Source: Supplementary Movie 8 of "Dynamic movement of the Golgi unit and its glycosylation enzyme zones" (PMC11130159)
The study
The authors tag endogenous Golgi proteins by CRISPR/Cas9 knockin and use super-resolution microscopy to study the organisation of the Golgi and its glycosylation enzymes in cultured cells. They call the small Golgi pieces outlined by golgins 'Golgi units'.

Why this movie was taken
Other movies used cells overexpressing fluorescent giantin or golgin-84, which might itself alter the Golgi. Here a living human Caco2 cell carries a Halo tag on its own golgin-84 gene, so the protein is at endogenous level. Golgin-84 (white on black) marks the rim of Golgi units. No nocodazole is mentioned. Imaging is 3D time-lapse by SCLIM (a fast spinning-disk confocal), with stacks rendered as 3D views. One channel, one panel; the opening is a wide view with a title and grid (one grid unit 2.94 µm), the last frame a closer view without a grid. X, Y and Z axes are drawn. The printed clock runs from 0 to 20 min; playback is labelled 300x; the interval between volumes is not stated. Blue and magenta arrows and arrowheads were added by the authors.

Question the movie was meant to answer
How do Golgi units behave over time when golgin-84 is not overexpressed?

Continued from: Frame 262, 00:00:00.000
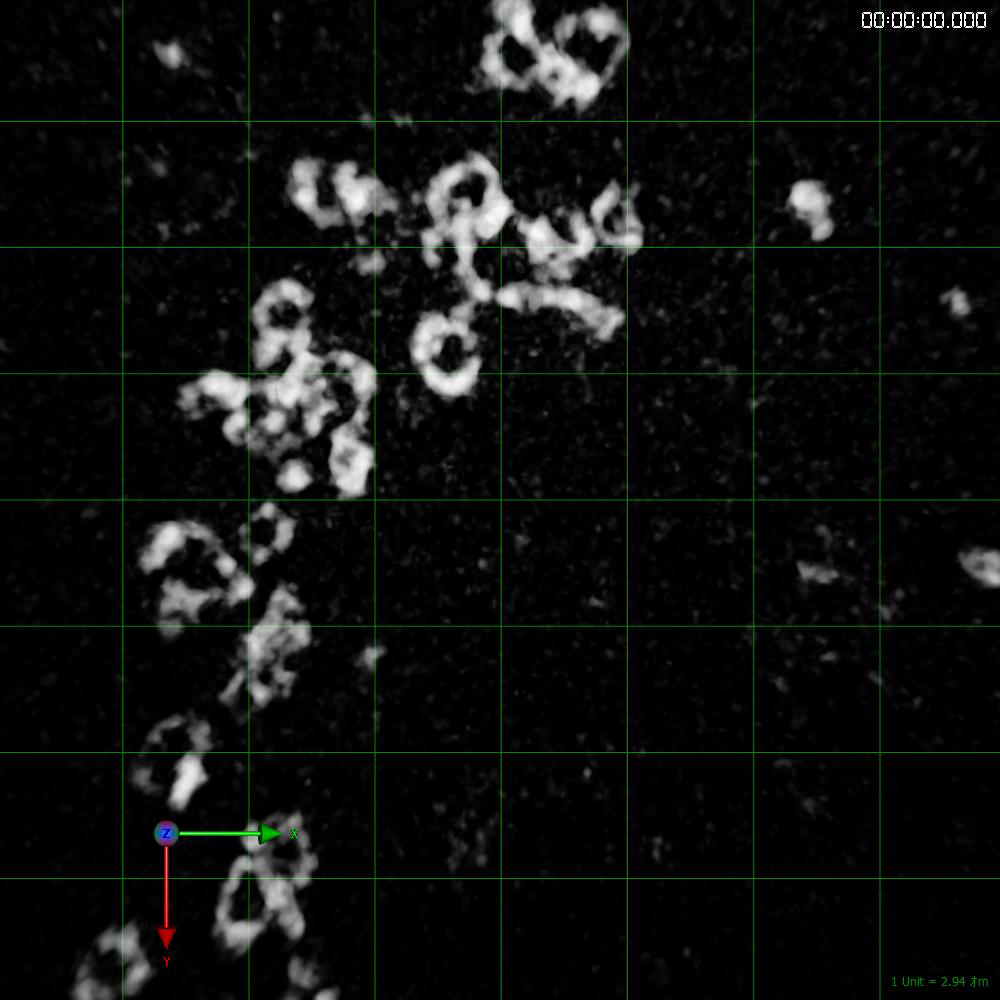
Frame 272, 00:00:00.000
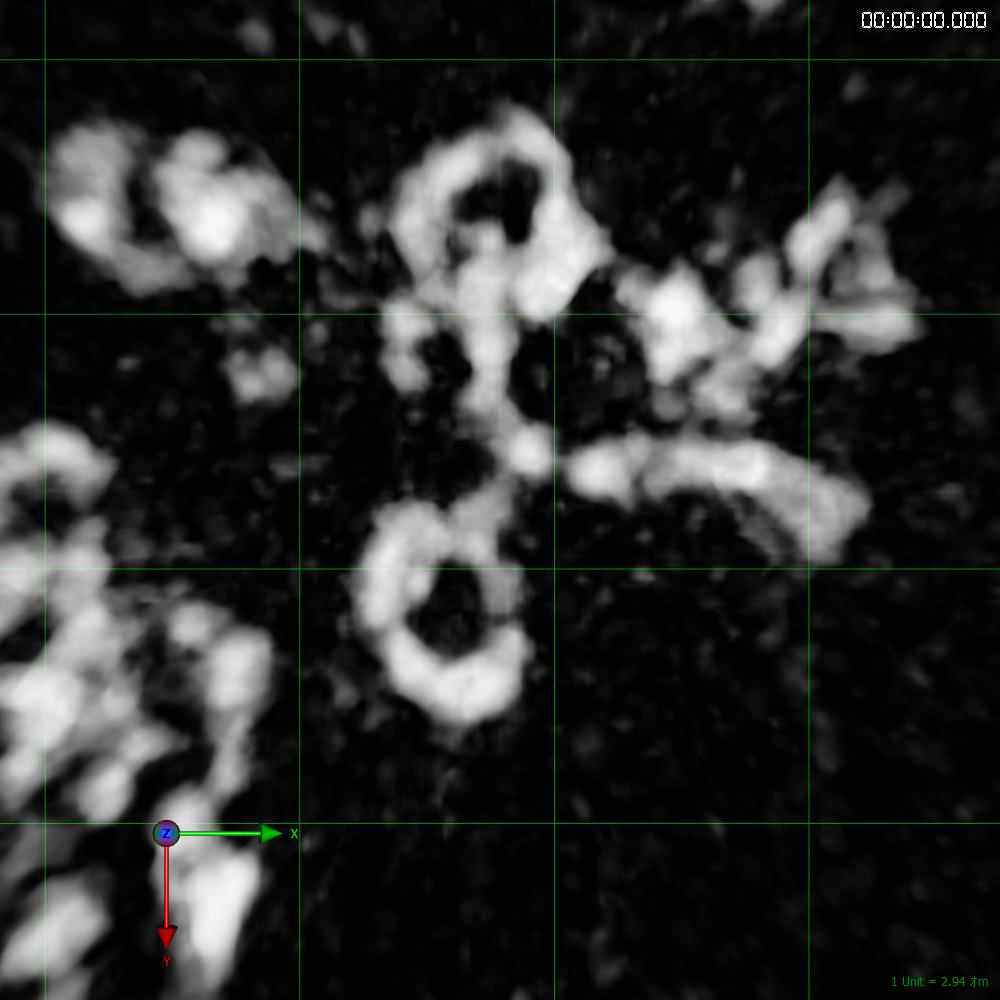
The Golgi has not changed over this interval: the clock stays at zero while the view moves in and tilts slightly, so any new outlines belong to the same membranes seen from another direction.

The added detail does clarify how the units are linked. The neck above the lower ring ends in a bead, then continues as a thicker golgin-84-positive strand that reaches the upper ring and seems to enter its opening. This strand could be part of the upper unit's rim drawn out as a tubule, or a separate element lying across it. The lower ring keeps one thin, notched side at this angle too, favouring a truly uneven golgin-84 rim over a tilt effect alone.

The bar broadens at its far end and shows a faint second edge, modestly supporting a unit seen nearly edge-on. A narrow gap still separates it from the bead, so the bar and lower ring start close but without a visible link.

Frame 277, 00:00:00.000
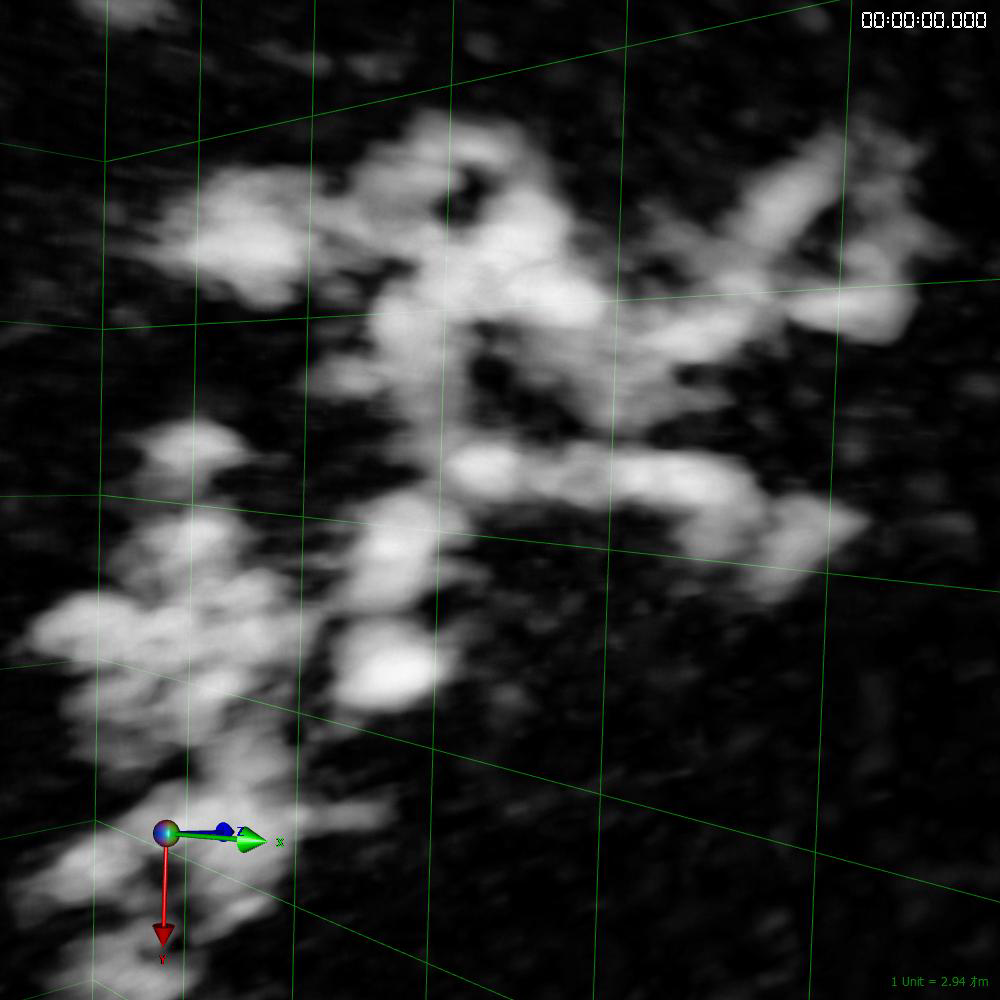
The Golgi is still at time zero. The volume has been turned by roughly 30° about its vertical axis, so the new joins and the fading ring shapes are not fusion or opening.

The turn does show depth. The lower ring now looks like two bright ends separated by a dim band. A flat ring seen obliquely would do this, because its ends line up along the line of sight, so uneven golgin-84 is possible but not required. The donor cluster becomes a layered mass, probably of units stacked at different depths, although blur along depth smears and merges them.

The bar stays elongated, and its far end resolves into a hooked arm. So small a turn would shorten a flat tubule by less than a fifth, and depth blur would hide that, so its length cannot tell a tubule from a disc seen edge-on. The hooked arm is the better hint that the bar is more than a simple rod.

The bar now appears to touch the strand, but the gap seen face-on shows they are separate, at least in golgin-84 signal.

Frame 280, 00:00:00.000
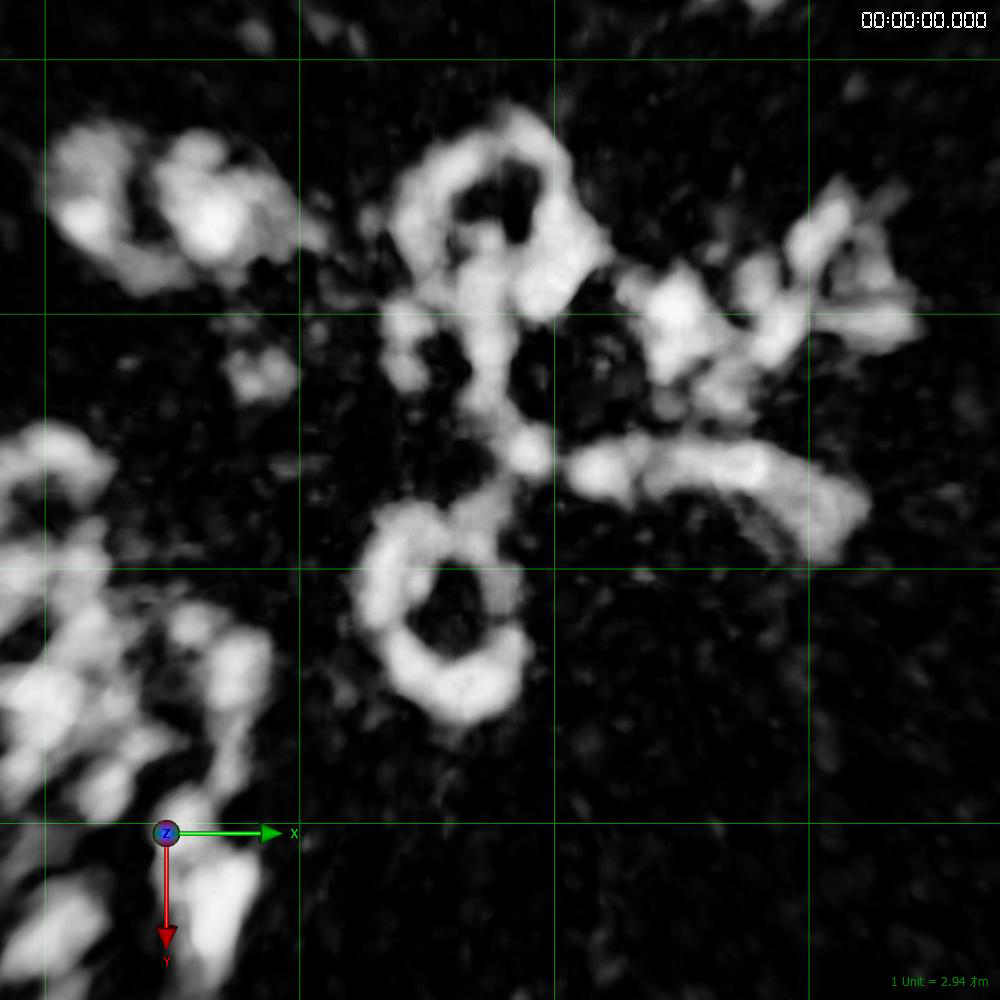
The Golgi has not changed: the clock is still at zero and the volume is turning back to face-on, so the rings and gaps that reappear are not units separating or re-forming.

The turn shows that the units face different ways. Partway round, the unit at the far end of the chain appears as a ring with a dark centre, yet face-on it is an angular frame of bars. It is therefore probably a tilted unit, so a bar or frame need not be a broken rim. The donor cluster separates again into beads, a mesh and an arc with a tail, as expected if its layered look came from overlap and depth blur.

The strand seems to enter the upper ring's opening only face-on; obliquely the opening looks clearer. That modestly favours a separate element at another depth over a drawn-out rim, although contact remains possible. The bar's gap from the bead returns, supporting separation at the start.

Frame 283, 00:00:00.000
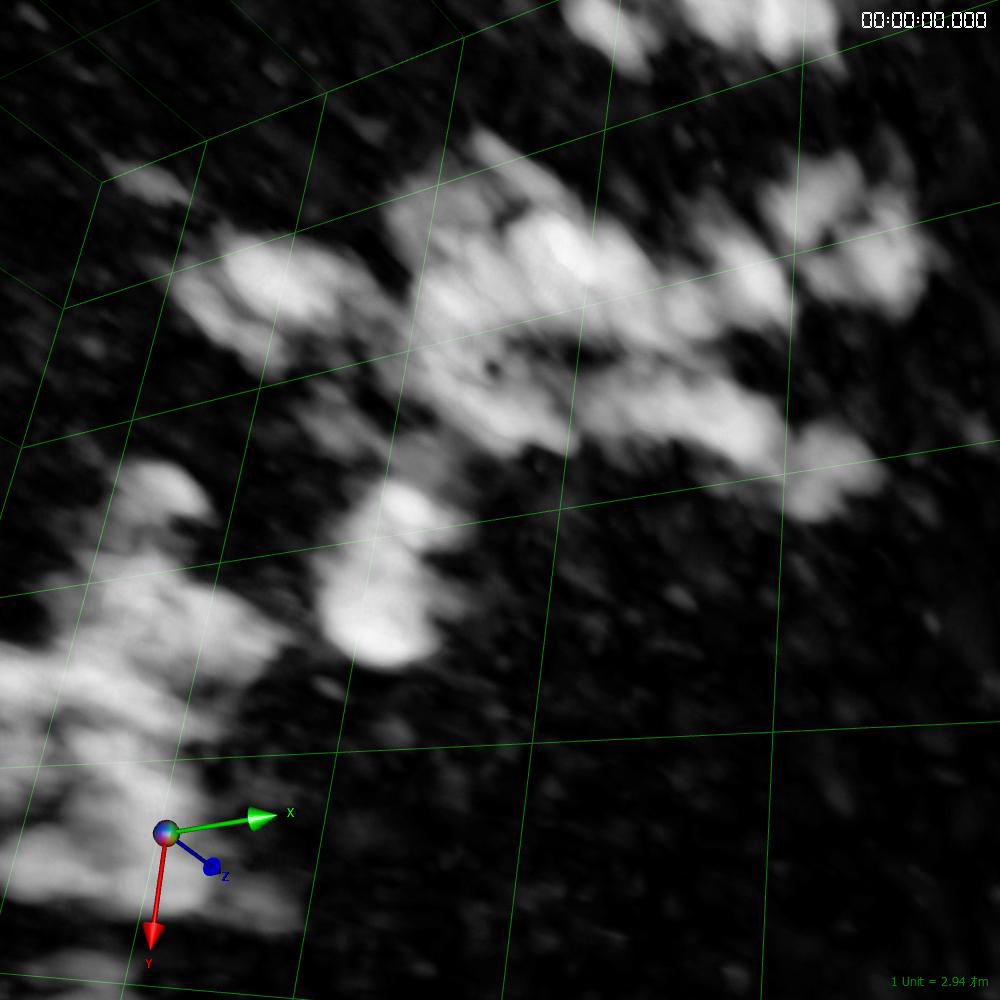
The Golgi has not changed: the clock is still at zero and the volume has been swung obliquely again, so the closing rings and merging strands are not membrane events. The lower ring narrows to a two-lobed mass with a notched side, as expected of a flat, tilted unit smeared by depth blur. Partway round, the far unit again shows a ring with a dark centre, strengthening the case that it is a tilted unit.

The isolated unit that later receives the transferred ring splits into an arc and a brighter mass lying side by side. It is therefore probably two closely apposed elements, or one strongly folded rim. It stays clearly apart from the donor's top ring, so the two partners start truly separate.

A small golgin-84-positive piece already lies near the gap between them. In the earlier passes it was no longer there by 1 min, so it is unlikely to be the fragment left by the transfer; it may instead have joined one of its neighbours, which cannot be traced.

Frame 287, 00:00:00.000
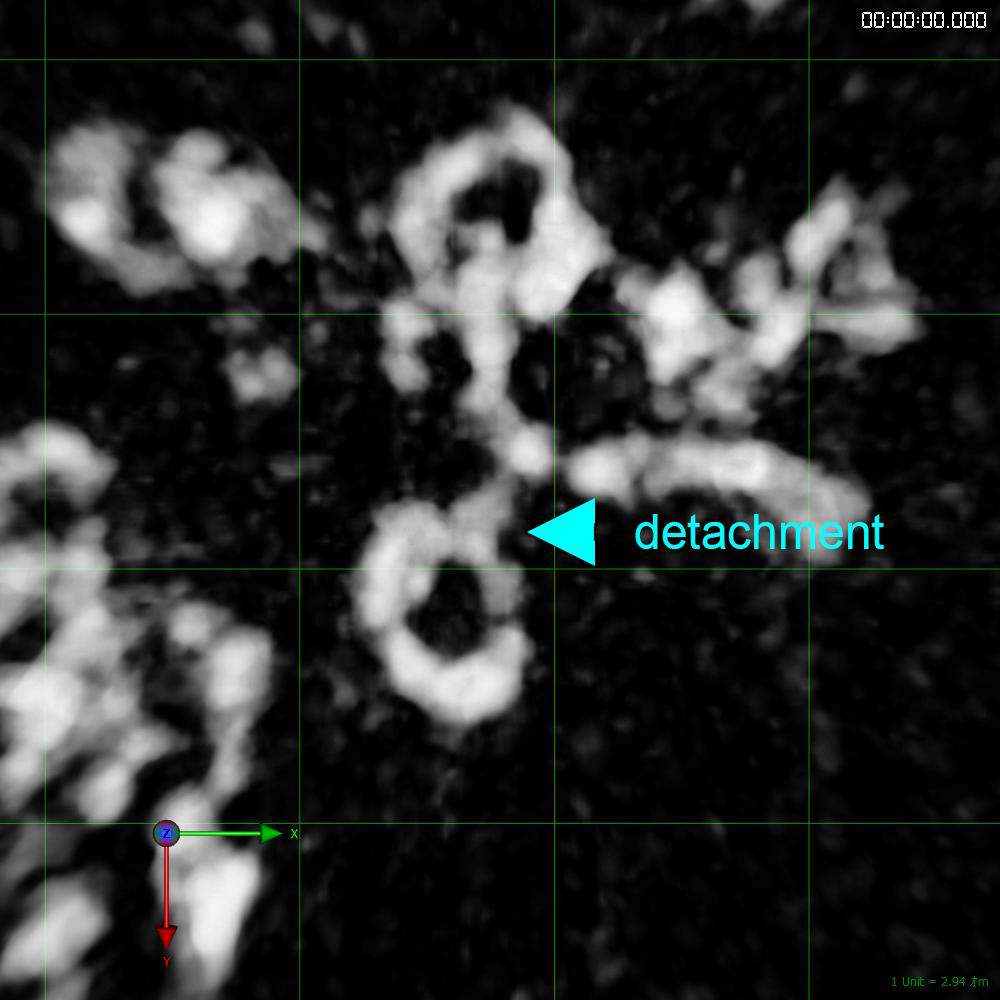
The lower ring is still attached: the clock remains at zero and the volume has simply turned back to face-on, so its reopening centre is not a unit re-forming. The authors now mark its neck with "detachment", which names the coming event, since a golgin-84-positive bridge still runs from the ring's shoulder to the bead at the end of the strand.

The neck stays visible as a dim bridge at every angle of the turn, which favours a physical connection over chance overlap, although tethering and membrane continuity still look alike. It is fainter than the bead or the ring, probably because it is a thin tubule holding little membrane and golgin-84. Such a constriction would be a natural place for a break. Motor pull could stretch it until it snaps, or fission proteins such as BARS, which cut Golgi tubules in other systems, could sever it; neither is visible here.

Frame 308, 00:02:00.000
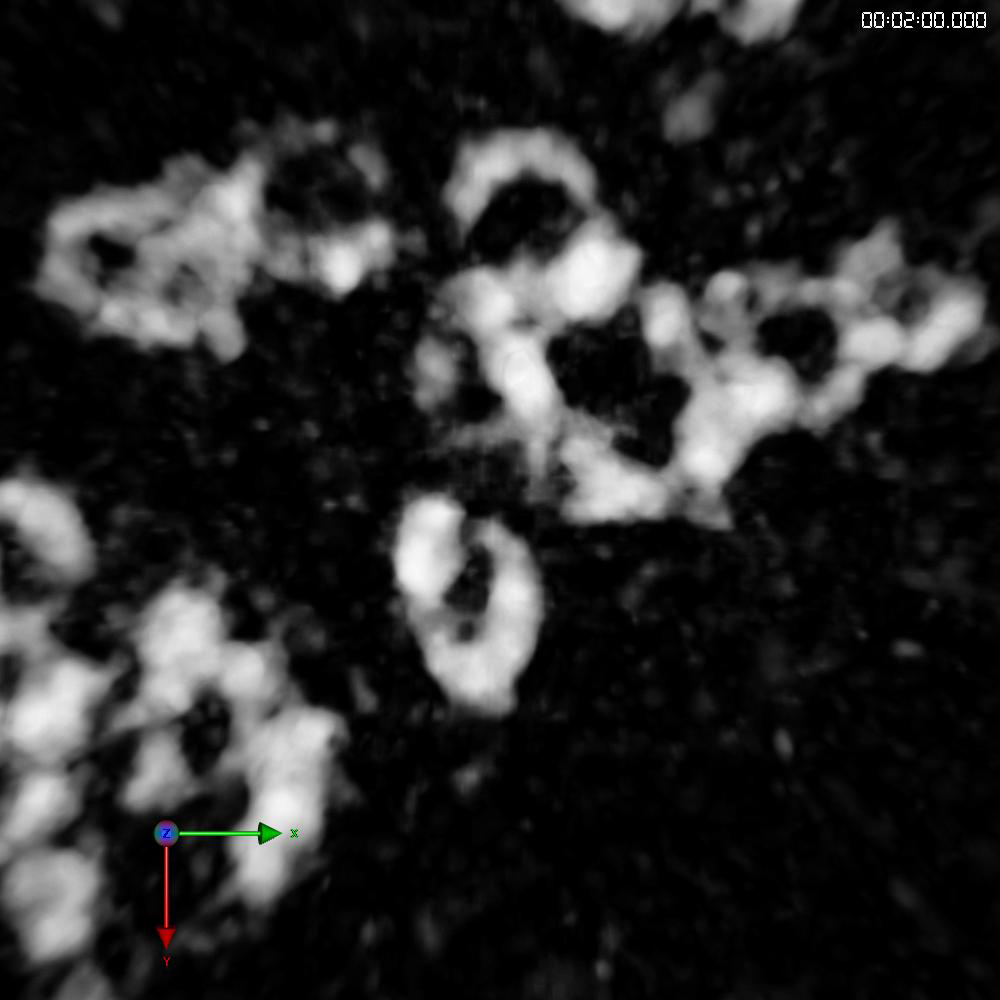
The lower ring breaks free within the first minute, while the units it leaves draw together. By 1 min the bridge has faded to about a tenth of the ring's brightness and the ring is a compact mass with small openings; by 2 min it is an oval ring with a notched top, still apart from the strand. A brief tilt or compaction probably explains the dip in shape, so the unit seems to survive scission with its rim largely intact. The break probably occurred at the thin neck, but whether pulling or a fission protein caused it cannot be seen.

Meanwhile the bar closes in on the strand and meets the far units, so upper ring, strand, bar and far units enclose a shared gap that narrows by 2 min. The bar's initial separation was therefore short-lived. Golgins probably hold these new contacts, though fusion remains unproven. The isolated unit spreads into a mesh beside a second, incomplete ring, favouring two apposed elements.

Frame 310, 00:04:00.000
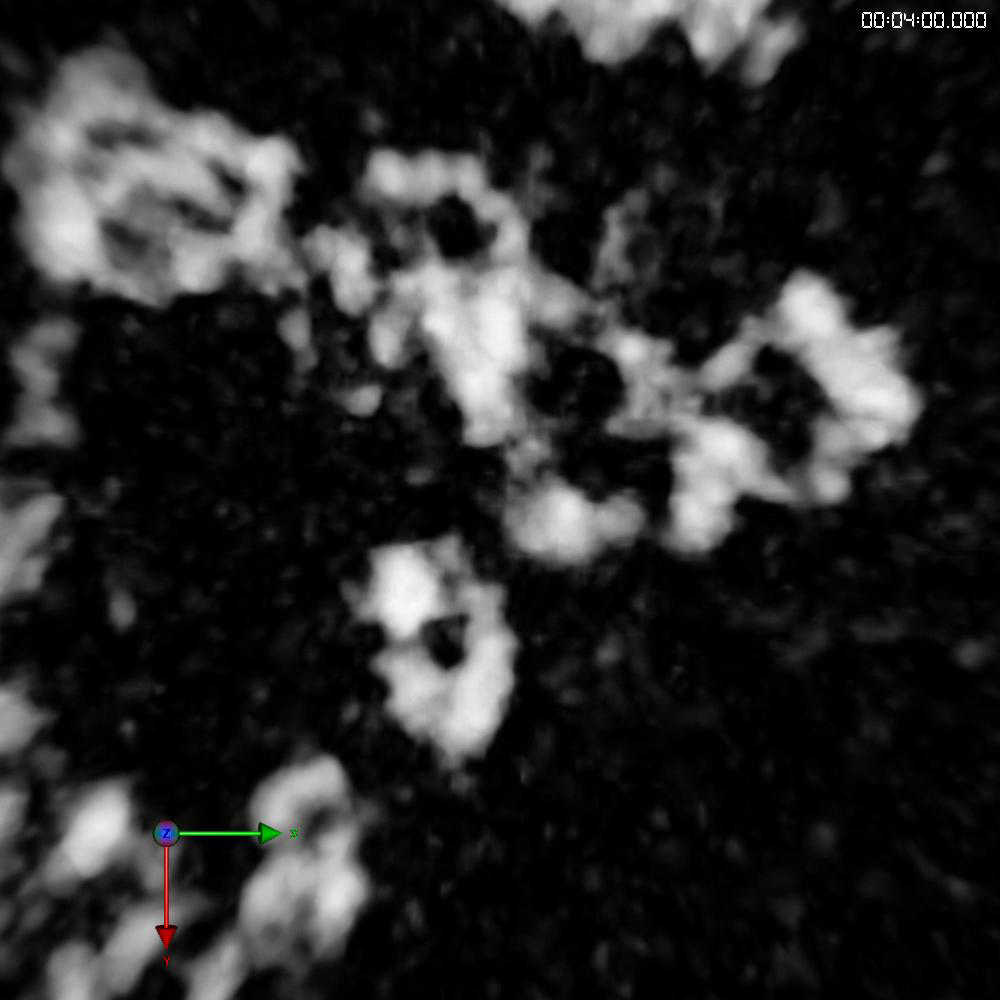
The chain keeps its overall linkage by swapping individual contacts while the detached ring stays independent. At 3 min, the strand and bar form one continuous V-shaped border running to the far units, and the shared gap is wide again, so the narrowing I noted was brief. By 4 min the bar is a compact body separated from the far units by a dark gap and joined to the strand only faintly. Its contact with the far units therefore lasted a couple of minutes at most, suggesting reversible tethering rather than stable fusion. The far units now outline a larger ring that meets the central cluster through another arm.

The detached ring shows two openings at 3 min, then one beside a bright mass, as expected from rim folding or tilt. The bar now lies near its upper side, but no link is visible. The incomplete second ring beside the isolated unit also breaks into small pieces, while that unit becomes a broader mesh; some rim material may have merged into it, though this cannot be traced.

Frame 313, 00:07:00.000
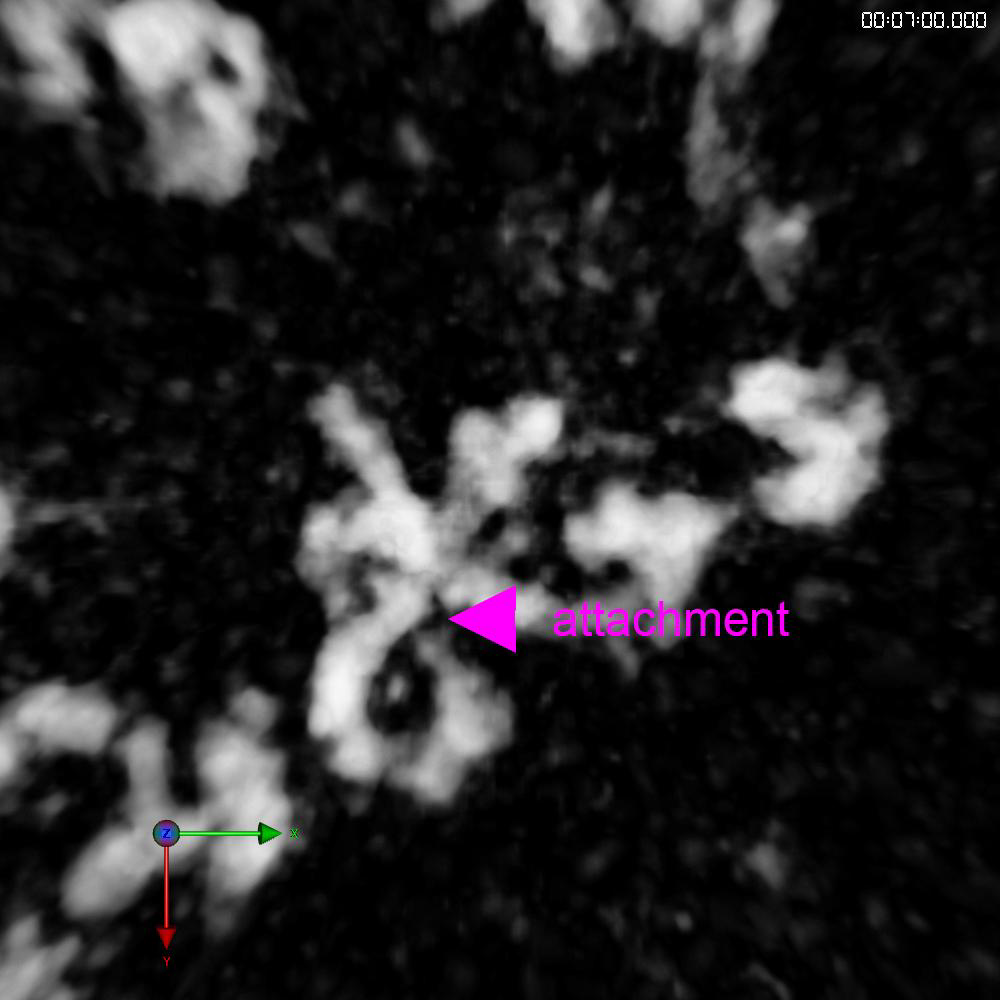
The Golgi takes the detached ring back after about six minutes of independence, mainly because the chain comes to the ring. At 5 and 6 min the free ring rounds up, with a dark centre and nearly closed rim, so a unit can keep its form without a visible link. Within the next minute the chain shifts about 1.7 µm toward it, while the ring itself moves only about 0.6 µm in the same direction. Motor-driven sliding or recoil of stretched links could explain such a jump.

At 7 min, marked as attachment, one side of the rim runs into the cluster as a thick golgin-84-positive strand, while a gap opens near the other side. This suggests that the rim opened and joined its neighbour after tethering, though overlap remains possible.

The chain pays for this regrouping: the far units build a broad loop with the strand by 6 min, then split into a compact mass and a separate hook.

